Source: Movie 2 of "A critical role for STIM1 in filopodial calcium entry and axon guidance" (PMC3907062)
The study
The authors culture spinal neurons from Xenopus embryos and test what STIM1, a calcium sensor in the endoplasmic reticulum, and the channel TRPC1 do in calcium signalling and guidance of growth cones.

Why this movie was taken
It is the dominant-negative STIM1 (XSTIM1-DN) condition of a store-depletion experiment, to be compared with control and TRPC1-knockdown growth cones. Single panel: one growth cone with its filopodia, expressing XSTIM1-DN and Lck-GCaMP3, a membrane-tethered calcium indicator (brighter when calcium near the plasma membrane rises). Pseudocolour: black lowest, white highest. In this protocol stores are emptied in calcium-free medium with CPA, an ER calcium pump inhibitor, and external calcium is then added back; the frame label reads 2 mM Ca2+ (the methods give 1.5 mM for the Fluo-4 version). Wide-field imaging, captured every 200 ms over about 7 min; the file holds fewer frames. Printed clock 0.0 to 418.6 s. No scale bar is visible in the frames seen.

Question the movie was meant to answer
With dominant-negative STIM1 expressed, does the calcium signal in the growth cone and its filopodia change during the recording, and if so where and when?

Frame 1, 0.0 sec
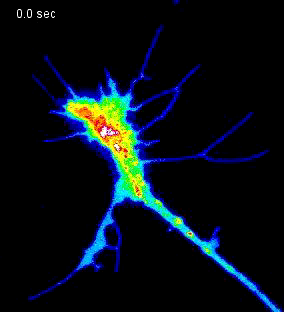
This is the tip of a spinal axon: the shaft feeds an elongated growth cone, which extends long, partly branched filopodia, and a thinner branch leaves from the growth cone's base. Filopodia sample the surroundings, and local calcium signals help steer the growth cone by acting on its cytoskeleton and adhesions. In other cells, when the ER loses calcium, STIM1 clusters and moves to ER-plasma membrane contacts, where it opens Orai and, in some cells, TRPC1 channels. This store-operated entry raises calcium beneath the membrane and supplies the ER pump for refilling. Here CPA blocks that pump so the stores leak empty, and restoring external calcium tests whether entry still occurs when XSTIM1-DN interferes with endogenous STIM1.

The growth cone starts with Lck-GCaMP3 signal strongest along its central axis, weaker at its margin and lowest in the filopodia. That gradient need not be a calcium gradient, since wide-field light sums over thickness and the centre holds more membrane and indicator. The bright spots in the centre and along the shaft are probably reporter-rich membranes or small swellings, though local calcium cannot be excluded. No calcium label is visible yet, so this is probably the baseline before add-back; one frame cannot show how full the stores are.

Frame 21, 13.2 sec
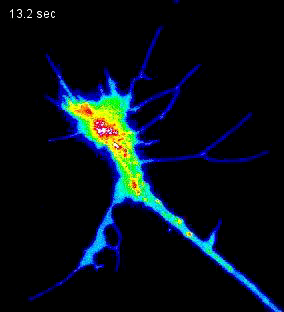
The growth cone holds its submembrane calcium roughly steady while its edge keeps remodelling. Lck-GCaMP3 signal shows no sustained rise in the body, shaft or filopodia, and no calcium label has appeared, so this still fits a baseline before add-back and does not yet test XSTIM1-DN.

At the leading corner, three filopodia keep their arrangement for about 10 s. Then, within about 3 s, the second one swings forward onto the leading filopodium, whose base brightens, and the third tilts forward into the gap. So fast a change is pivoting at the filopodial bases, probably driven by forces on weakly attached shafts, rather than retraction by actin turnover. The brighter base is then most simply two filopodia lying together, not calcium. The margin on the concave flank widens slightly, while a side process on the shaft lengthens, probably by actin assembly.

Bright patches in the growth cone shift slightly tipward, while those in the shaft barely move. Their persistence favours reporter-rich membranes over brief calcium release.

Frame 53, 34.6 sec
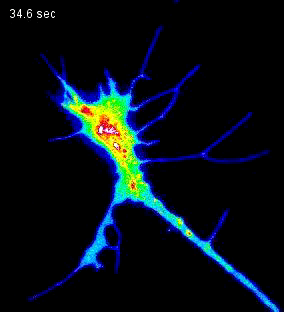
The growth cone is still at calcium baseline, and its activity in this interval is mechanical. Lck-GCaMP3 shows no sustained rise in the body, filopodia or shaft, and no calcium label has appeared, so the effect of XSTIM1-DN on entry remains untested.

At the leading corner, the filopodium that swung over now lies across the leading one: its tip stands clear on the far side by about 16 s and stays there, while the leading tip swings outward. The third process lengthens until about 29 s. The margin between these crossed bases then thins and opens a small gap, and the flank that had widened becomes concave, leaving its filopodium on a pointed base. Local retrograde actin flow outpacing assembly probably withdraws this veil while bundled filopodia persist. The shaft's side process nearly doubles in length as its broad base narrows, perhaps passing membrane into it, and a small bulge begins to fill out on the side branch.

The patch near the leading corner brightens modestly and stays bright, while a filopodial base brightens late. Gathered or thickened membrane explains both more simply than calcium, though a small local rise is possible.

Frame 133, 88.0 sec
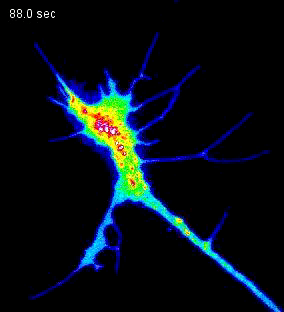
The growth cone still holds its submembrane calcium near baseline while it turns its leading corner into a single tapered extension. The gap between the two filopodial bases closes within about 20 s, the short second process disappears early, and the remaining long filopodium advances outward on a thickening base. Renewed actin assembly and membrane filling this base probably explain the change, so the earlier veil withdrawal was local and brief. A side filopodium becomes distinct at this corner late in the interval, while one on the opposite side shortens slightly and the shaft's side process stops lengthening.

The bright patch near the corner, which I described as staying bright, shrinks by about 53 s; small spots later lie along the new extension. Membrane or organelles moving forward fit this better than calcium release, but cannot be proved here. The central patch spreads modestly without a matching rise in the filopodia or shaft. With no calcium label yet, XSTIM1-DN's effect on entry remains untested.

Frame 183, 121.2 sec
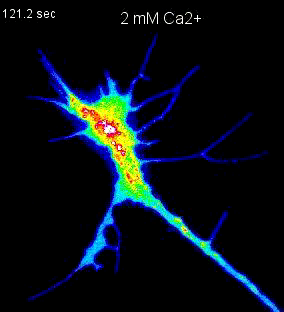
Calcium is now back outside the cell, but the growth cone shows no general calcium rise. The 2 mM Ca2+ label appears between 93 and 95 s, and over the next 27 s or so Lck-GCaMP3 stays near baseline in most filopodia, the margin, branch and shaft. XSTIM1-DN may be blocking store-operated entry, but it is too early to say. The study's control growth cone has also barely changed 30 s after its own label, so slow solution exchange or slowly building entry could look the same, as could incomplete emptying or weak indicator sensitivity.

The brightest part of the central patch enlarges slightly, a trend that started before add-back, while the average central signal stays flat until about 102 s. Gathering membrane or organelles explain this at least as well as local calcium. The leading filopodium's base brightens around 104 to 109 s, then fades as its tip draws back slightly, and the base of the filopodium on the concave flank also brightens a little. Thickening membrane or small local calcium rises could do this. The neighbouring side filopodium lengthens markedly, starting before the label, so restored calcium did not trigger its growth.

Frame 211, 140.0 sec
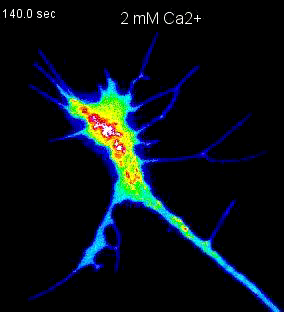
About 45 s after the label appeared, the growth cone mounts no large calcium response, but its body begins a slight, slow brightening. Lck-GCaMP3 rises by a few per cent on the display scale in the central domain and somewhat more in the front margin, while most filopodia, the branch and distal shaft stay near their earlier level. Slow, weak calcium entry could do this, but so could added membrane: a short spike on the margin withdraws between about 133 and 138 s, just where the margin brightens.

The central patch gradually extends toward the leading corner and the spot behind it enlarges. Organelles or reporter-rich membrane gathering there probably explain these shapes better than calcium.

The filopodia remain mobile. The neighbouring side filopodium swings forward, and a thin process sweeps briefly between its base and the flank filopodium from about 124 to 127 s. By 128 s a second filopodium is distinct beside the leading one, where a faint, broad sheet lay before; two filopodia have probably separated as the membrane between them withdrew. The shaft's side process resumes lengthening. Actin-based protrusion therefore continues without a broad calcium surge.

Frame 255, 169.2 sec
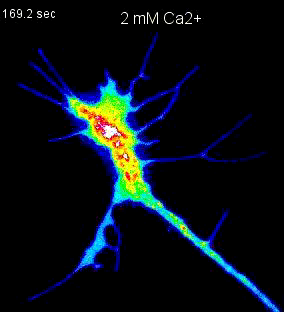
About 75 s after the label appeared, the growth cone still shows no large calcium rise. Lck-GCaMP3 stays low in the filopodia and steady in the branch, while the front margin completes its small rise and the centre brightens a little more. Suppressed store-operated entry under XSTIM1-DN fits this, assuming emptied stores and a sensitive enough indicator. Slow arrival of calcium is not yet excluded, because the study's control growth cone is also only slowly brightening at this stage and surges much later.

The central signal rearranges. The spot behind the main patch divides by about 149 s: one part stays close, while the other shifts toward the shaft and then nearly stops. The main patch's core becomes more compact as its forward extension recedes. Such movement favours transported or regrouping membrane organelles over a spreading calcium signal, though a local rise remains possible.

At the leading corner, the shared filopodial base withdraws and the two filopodia separate down to the body, supporting the earlier idea of unzipping. The neighbouring side filopodium lengthens steadily, whereas the shaft's side process shortens after about 155 s, so each filopodium is probably regulated locally.

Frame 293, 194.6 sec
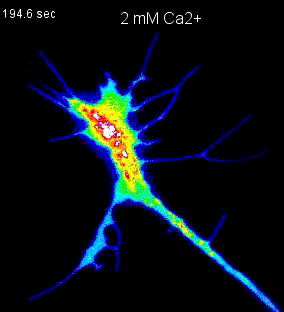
About 96 to 102 s after the calcium label appeared, the growth cone still mounts no general calcium rise. Lck-GCaMP3 stays low in the filopodia and near its earlier level in the margin, branch and shaft, which extends the evidence for suppressed store-operated entry under XSTIM1-DN, with the same caveats about store emptying and indicator sensitivity.

The leading corner nevertheless changes quickly. The middle filopodium withdraws by about 179 s, probably as retrograde flow outpaces assembly at its tip, and is only faintly visible again near its neighbour by the end. That side filopodium swings rearward by 179 s, then forward by 187 s, and finishes shorter. Such rapid pivoting suggests a weakly attached filopodium turned at its base, perhaps by actomyosin forces. The leading filopodium keeps its direction, so it may be better anchored.

Centrally, bright spots spread ahead of the main patch and one becomes distinct by the end, while the nearest trailing spots drift slightly forward. Regrouping organelles or reporter-rich membrane remain likelier than calcium entry, although a local central rise cannot be excluded.

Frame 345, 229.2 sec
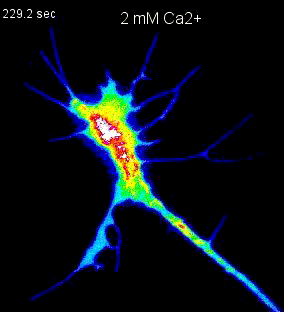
About 135 s after the label appeared, the growth cone still mounts no calcium surge: Lck-GCaMP3 stays low in the filopodia and near its earlier level in the margin, branch and distal shaft. This continues to fit suppressed store-operated entry under XSTIM1-DN, with the same caveats.

The shaft nearest the growth cone does brighten, by roughly 10 to 15% on the display scale, most of it by about 210 s. Reporter-rich membrane moving into this stretch or a modest local calcium rise could do this. Centrally, the spots ahead of the main patch gradually join it into one larger, brighter patch, while strong signal withdraws from the leading corner. Organelles or membrane drawing together would explain both changes, but a local calcium rise is harder to dismiss as centre and shaft brighten together.

The middle filopodium is gone by about 200 s, and its side neighbour lengthens again. Beside the leading filopodium, whose tip stays put, a second process shows faintly by 219 s, is barely visible at 224 s, then is long and distinct at 229 s. That is probably too fast for actin assembly alone, so an existing filopodium has more likely swung into focus or separated from the leading one.

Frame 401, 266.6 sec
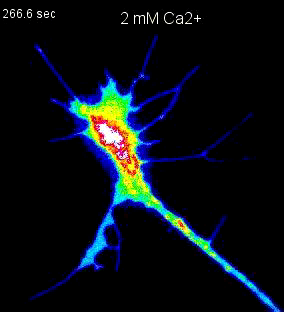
About 172 s after the label appeared, the growth cone still shows no general calcium surge. Lck-GCaMP3 stays near its earlier level in the margin, branch and most filopodia, while an outer forked filopodium keeps dimming and may be leaving focus. This fits suppressed store-operated entry under XSTIM1-DN, with the same caveats.

The second process swings onto the leading filopodium between about 239 and 246 s. As the two meet, brightness zips from base to tip in about 5 s and the signal roughly doubles, as expected when two filopodia lie together. It lasts about 12 s, then clears from the base outward, leaving a bright spot at the tip. The second process has probably come away at its base and collapsed toward the tip, although a brief calcium transient confined to this filopodium cannot be excluded. Its side neighbour shortens steadily to roughly half its length, probably as retrograde flow outpaces tip assembly.

Centrally, the main patch enlarges rearward and nearly joins the trailing spots, while the corner's foremost spot fades. Organelles or membrane gathering from both sides would explain this, although a slow local calcium rise remains possible.

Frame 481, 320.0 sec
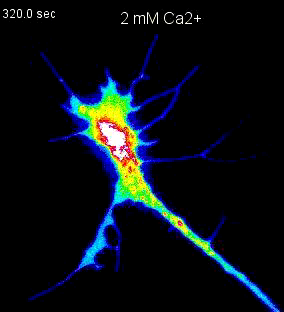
About 225 s after the label appeared, the growth cone still shows no calcium surge, and this is now telling. At a similar lag the study's control growth cone roughly doubled its displayed signal, brightening its filopodia as well as its body; here the whole rise since before the label is only about 11%. Lck-GCaMP3 stays near its earlier level in the filopodia, margin and branch, fitting suppressed store-operated entry under XSTIM1-DN. The shaft near the growth cone, however, brightens further.

The leading filopodium carries its bright spot from the tip toward the body, speeding up about threefold by the end. Meanwhile its tip first advances by nearly a quarter of the filopodium's length, until about 293 s, then withdraws by slightly more. If the spot is a membrane swelling or cargo riding retrograde actin flow, assembly first outran that flow, then slowed as the flow quickened. The neighbouring side filopodium shortens to a stub.

Centrally, the main patch merges with its nearest trailing spot as its forward end recedes. Regrouping membrane or organelles fit this redistribution best, but a local calcium rise remains possible.

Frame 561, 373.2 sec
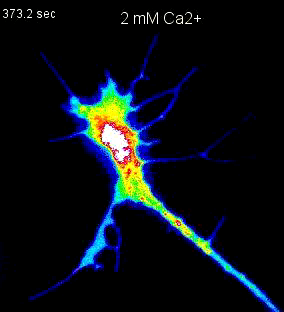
About 279 s after the label appeared, the growth cone still shows no general calcium surge. It has passed the lag, roughly 180 to 240 s, at which the study's control growth cone surged, so a merely delayed store-operated response under XSTIM1-DN becomes unlikely, with the same caveats about store emptying and indicator sensitivity. Lck-GCaMP3 stays near its earlier level in most filopodia, the margin, branch and distal shaft. The neck and the shaft next to the growth cone continue their slow rise, by several per cent on the display scale.

The leading filopodium carries its bright spot to its base within roughly the first 20 s, where it is no longer distinct, while the tip now holds its position. Cargo delivery into the body therefore continues without further shortening, probably because tip assembly again balances retrograde flow.

Centrally, the main patch stays merged with its trailing spot. Small spots beside a filopodial base and at the neck of the shaft become more distinct early and then persist almost in place. Persistent, nearly stationary spots suggest organelles or reporter-rich membrane, but the signal also rises between them along the shaft, so a slow local calcium rise could contribute.

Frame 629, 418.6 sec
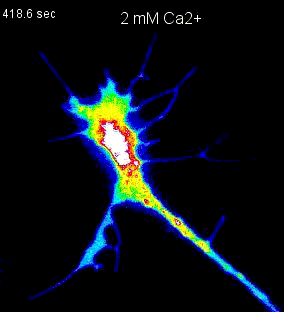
The growth cone ends the recording, about 324 s after the label appeared, without a calcium surge. Lck-GCaMP3 stays low in the filopodia and near its recent level in the front margin, branch and distal shaft. The study's control surged well within this time, so the movie best fits XSTIM1-DN suppressing store-operated entry, provided the stores were emptied here too.

The central domain, neck and adjoining shaft do keep brightening slowly: the gap between the main patch and its merged trailing part fills in, and the near shaft gains a further 7% or so, mostly by 400 s. The shaft is now about 70% above its pre-label level on the display scale, its largest gain anywhere outside the centre. Organelles or reporter-rich membrane accumulating there, or slow residual calcium entry, would look alike. The spots at a filopodial base and at the shaft's neck strengthen, then persist nearly in place.

Most filopodia hold their shape, so motility has quietened. The outer forked filopodium reaches its faintest after dimming through most of the movie, probably by leaving focus. A reporter-positive blob leaves a looped filopodium at about 384 s and reaches the body's edge by about 399 s, perhaps a membrane fragment or a swinging tip.

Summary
Emptied ER stores normally make STIM1 open plasma-membrane channels, so calcium add-back raises submembrane calcium. XSTIM1-DN should interfere with this step. From 0 to about 93 s, before the label, this growth cone kept Lck-GCaMP3 near baseline while filopodia at its leading corner swung together and the corner reformed as a tapered extension. The 2 mM Ca2+ label appeared between 93 and 95 s, and no surge followed in the next 324 s. The study's control growth cone brightened slowly after its label, then surged from about 180 s, roughly doubling its displayed signal by about 235 s, filopodia included. Here the rise at that lag was about 11%.

The signal instead changed slowly and locally. The front margin brightened modestly between about 105 and 170 s. The central patch enlarged from about 120 s, merged with trailing spots by 320 s and was largest at 418.6 s, while the leading corner dimmed to about half. The shaft next to the growth cone rose in steps, notably before 210 s, to about 70% above its pre-label level on the display scale. Gathering organelles or reporter-rich membrane may explain much of this, but slow calcium entry could contribute.

Filopodia stayed mobile, separating at 128 to 169 s, pivoting at 179 to 187 s and merging near 246 s. The leading one then carried a spot inward, speeding up until about 330 s, and most were quieter by the end.

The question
The movie answers partly. The filopodia show no sustained calcium rise after add-back; several dim slightly and one forked filopodium fades through most of the movie. The side branch stays flat. One leading filopodium brightened for about 15 s from 246 s, just as a neighbour swung onto it, so merging is likelier than a transient. The front margin rises slightly, and the central domain, neck and adjoining shaft rise gradually. The average central signal was flat until about 102 s, then rose, although its brightest area had begun to grow earlier. Much of the centre reaches the top of the display, so its true size cannot be judged. Compared with the control, this fits strongly reduced store-operated entry, especially in filopodia. The TRPC1-knockdown growth cone likewise shows no surge in the 245 s after its label. These are single cells with separate display scaling, so confirmed store emptying, repeats and raw traces are still needed.

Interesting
First, centre and shaft brighten as the leading corner dims. Membrane or organelles may be withdrawing from that corner, or slow residual entry may be confined to the centre and shaft. I am confident of the change, not of its cause. Co-imaging a calcium-insensitive Lck marker with an ER marker, then adding ionophore, would separate indicator amount from calcium.

Second, the leading filopodium carries a spot to its base while its tip advances, withdraws, then holds. The spot appears as the merged filopodium clears from its base, so it may be that neighbour's collapsed membrane riding retrograde flow. I am sure of the movement and unsure of the carrier. Actin speckle imaging with membrane or integrin labels, and myosin II inhibition, would test this.

Third, neighbouring filopodia lengthen, shorten, pivot and merge independently without a sustained calcium rise. Local adhesion and actin turnover may suffice for this motility. I am confident of the independence but not of the absence of brief transients, which this pseudocoloured file may miss. Full-rate ratiometric imaging with calcium buffering would test it.

